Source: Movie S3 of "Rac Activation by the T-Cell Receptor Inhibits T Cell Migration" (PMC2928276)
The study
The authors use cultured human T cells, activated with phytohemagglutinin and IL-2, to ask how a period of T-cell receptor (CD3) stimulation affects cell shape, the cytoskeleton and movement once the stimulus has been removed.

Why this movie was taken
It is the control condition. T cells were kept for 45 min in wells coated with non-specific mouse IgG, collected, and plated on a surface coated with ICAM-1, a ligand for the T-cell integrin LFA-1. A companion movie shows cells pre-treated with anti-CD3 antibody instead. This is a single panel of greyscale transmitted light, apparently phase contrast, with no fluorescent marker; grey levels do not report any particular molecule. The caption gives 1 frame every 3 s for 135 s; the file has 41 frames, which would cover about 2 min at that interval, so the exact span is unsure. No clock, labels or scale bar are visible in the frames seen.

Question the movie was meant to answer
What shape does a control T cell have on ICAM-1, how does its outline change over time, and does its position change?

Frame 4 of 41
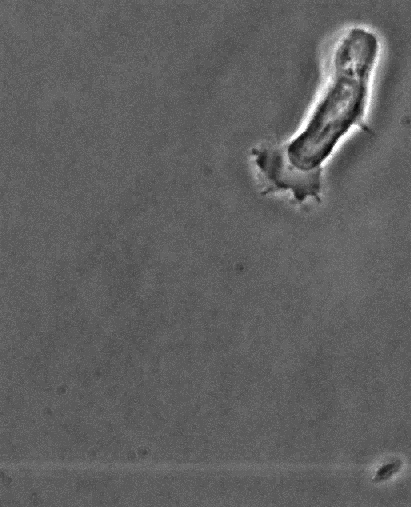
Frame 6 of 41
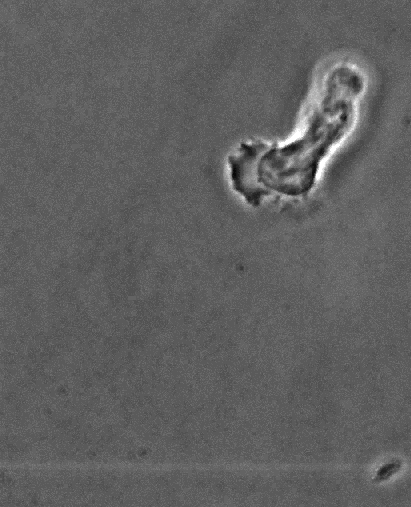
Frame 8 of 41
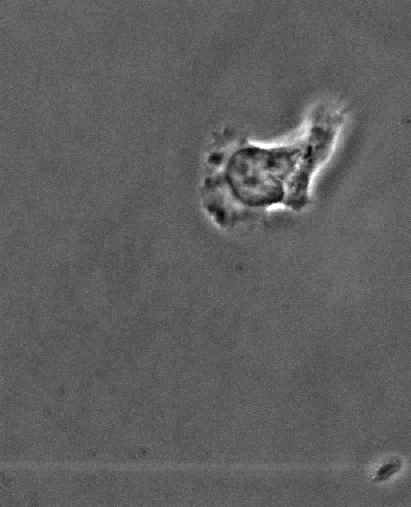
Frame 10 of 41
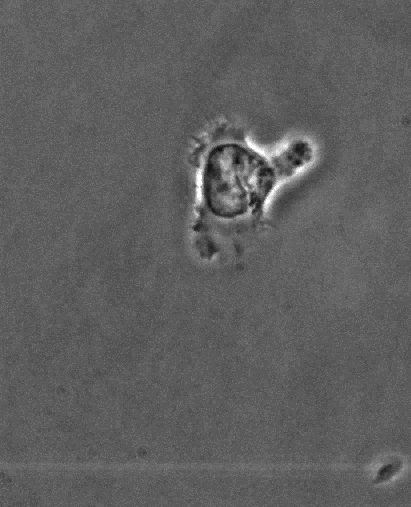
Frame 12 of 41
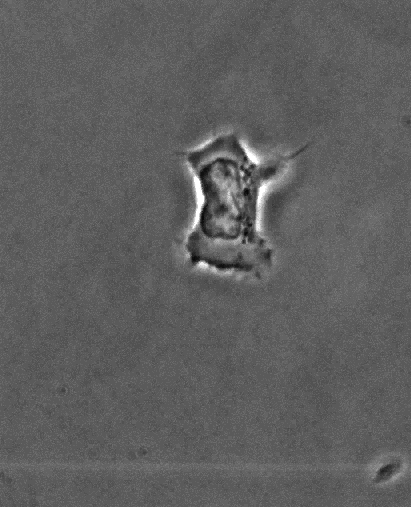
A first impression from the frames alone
The cell zigzags between two recurring headings at a roughly regular interval. Seen: the presumed nucleus follows one heading in about frames 6-10, a nearly perpendicular one in about 11-15, returns close to the first by about 19-22, takes the second again in about 24-28, and drifts partly back toward the first in about 31-35, when a flank protrusion appears on that side. Corresponding phases are roughly 12-13 frames apart (about 35-40 s at 3 s per frame). The net path stays on the diagonal between the two headings. The notes treat these as separate turns and do not point out the alternation. Known: Dictyostelium amoebae tend to alternate pseudopods left and right, which gives persistent zigzag paths. Inference: the losing side may keep a short-lived bias to protrude again, or front competition may have an intrinsic rhythm, so sharp turns need not cost net persistence. The movie holds only about two and a half cycles of one cell, so chance or an unseen external bias remains possible.

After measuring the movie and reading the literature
One crawling T cell swings between two headings
One fast T cell turned about 70 degrees twice, roughly 35 seconds apart, each time swinging at least part-way back, as its front split and one side won; a single cell with two cycles cannot show that it has a rhythm.

What is missing comes first: this is 1 cell with 2 intervals. A test of alternation over many cells, and a sensor for residual activity on the losing side, cannot be done with these movies. The one comparable control cell (S5) does not repeat the pattern (autocorrelation 0.16, p 0.18), although it barely moves.

The swing itself is real. With the field fixed to about a pixel, the nucleus travels left (163 deg, frames 6-10), down (92, frames 11-15), left (153, frames 18-23), down (78-98, frames 23-28), then part-way back (133, frames 31-34). The whole-cell outline gives the same order. Matching turning points are 11-12 frames apart, or 34-36 s; Figure 2E's time stamps support 3 s per frame.

The turns have a visible precursor. In 3 of 3 episodes the front splits, one lobe wins and the nucleus follows it. The direction of new protrusion predicts nuclear heading one frame later (r 0.92, against 0.71 with no delay). So in this cell protrusion leads the turn. Why one lobe wins is not imaged.

Is it rhythmic? Nuclear heading autocorrelation reaches 0.74 at 12 frames, matched by 1.5% of non-oscillating simulated paths; for the whole cell it is 0.63 and 4.2%. The pattern was chosen by eye, so these values flatter it. A heading that simply tends back to its mean must also alternate, so memory of the losing side is not needed. The nuclear track suggests fast turns to one side and slow returns (p 0.005), but the whole-cell track does not confirm it (p 0.10), and nuclear deformation could exaggerate it.

A cue shared by all cells is unlikely: control tracks in Figure S1D spread in all directions, though a local cue in this one-cell field is not excluded.

The source paper says several lamellae may form and one quickly becomes dominant. It shows this cell only to 24 s and tracks at 30 s, too coarse for this swing. I found no turn order or interval there.

The nearest paper opened, PMC3110194, reports zigzag crawling in microglia and proposes it for all crawling cells; Dictyostelium alternates split pseudopods. T cells are known to redirect by lamellipodium retraction, a different route. What remains is a plausible T-cell example of a known behaviour. The test is many control cells filmed at 3 s for 10 min, comparing turn order and intervals with shuffled sequences.

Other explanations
1. Intrinsic steering rhythm or short-lived memory of the losing side (about 12%). For: two near-equal intervals; surrogate p 0.015 (nucleus), 0.042 (cell). Against: 1 cell, 2 intervals, pattern chosen after viewing, 0 of 1 in the comparable control cell. The deciding tests (turn alternation against shuffled order over many cells; a Rac or PIP3 sensor) cannot be run on these movies.
2. Lagging rear steers the slow return (about 10%). For: in the nuclear track returns are slower than turns; rear axis swings less (sd 16 against 23 deg). Against: the rear axis lags heading by geometry alone; the turn-return asymmetry is not significant in the cell centroid (p 0.10); and the return at 17-18 also involves a lobe contest.
3. External bias such as flow or gradient (about 3%). Against: in Figure S1D the tracks of IgG cells, pooled from 5 experiments, spread in all directions. That does not exclude a local cue in this field, which has one cell.
4. Stage drift: excluded. Timing: Figure 2E's 6, 12, 18 and 24 s panels look like frames 3, 5, 7 and 9, supporting 3 s per frame.

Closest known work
Nearest: PMC3110194 (passages read): zigzag turning in microglia and a model cell, proposed as general to crawling cells; discusses oscillating Dictyostelium and laterally oscillating keratocytes. Same: left-right return that keeps net direction. Differs: microglia, many cells. Left as new here: only a possible T-cell example at about 35 s.
PMC2668753 (passages read): Dictyostelium split pseudopods at about 55-60 deg; alternating steps about 3 times more frequent; mean interval 15 s. Same: splitting drives zigzag. Differs: organism and large sample.
PMC6705860 (passages read): in microglia biased ruffling precedes turns, as protrusion does here; inter-turn time about 2 min.
PMC8173256 (passages read): T cells redirect after cAMP-linked lamellipodium retraction (mean 108 deg); stalled cells oscillate at about 212 s. Differs: our front splits while the cell keeps moving.
PMC7725310 (passages read): neutrophil pseudopod kinetics similar to Dictyostelium.
PMC2808253 (passages read): T cells turn often after microtubule loss; no alternation in passages read.
PMC10150694 and PMC3310873 (abstract openings only): competing fronts in neutrophil-like cells; a memory model for alternating pseudopods.

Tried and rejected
First threshold segmentation failed; replaced by local-variance masks, checked by overlay. Texture matching fails at steps 6, 24 and 25, so hand midpoints were used. Whole-cell centroid not used after frame 30, where the border cuts the cell. My own sawtooth reading was cut back: significant for the nucleus but not the cell centroid (p 0.10). Rear-axis lag is not a test of rear steering. S5 is a weak negative because that cell barely moves.

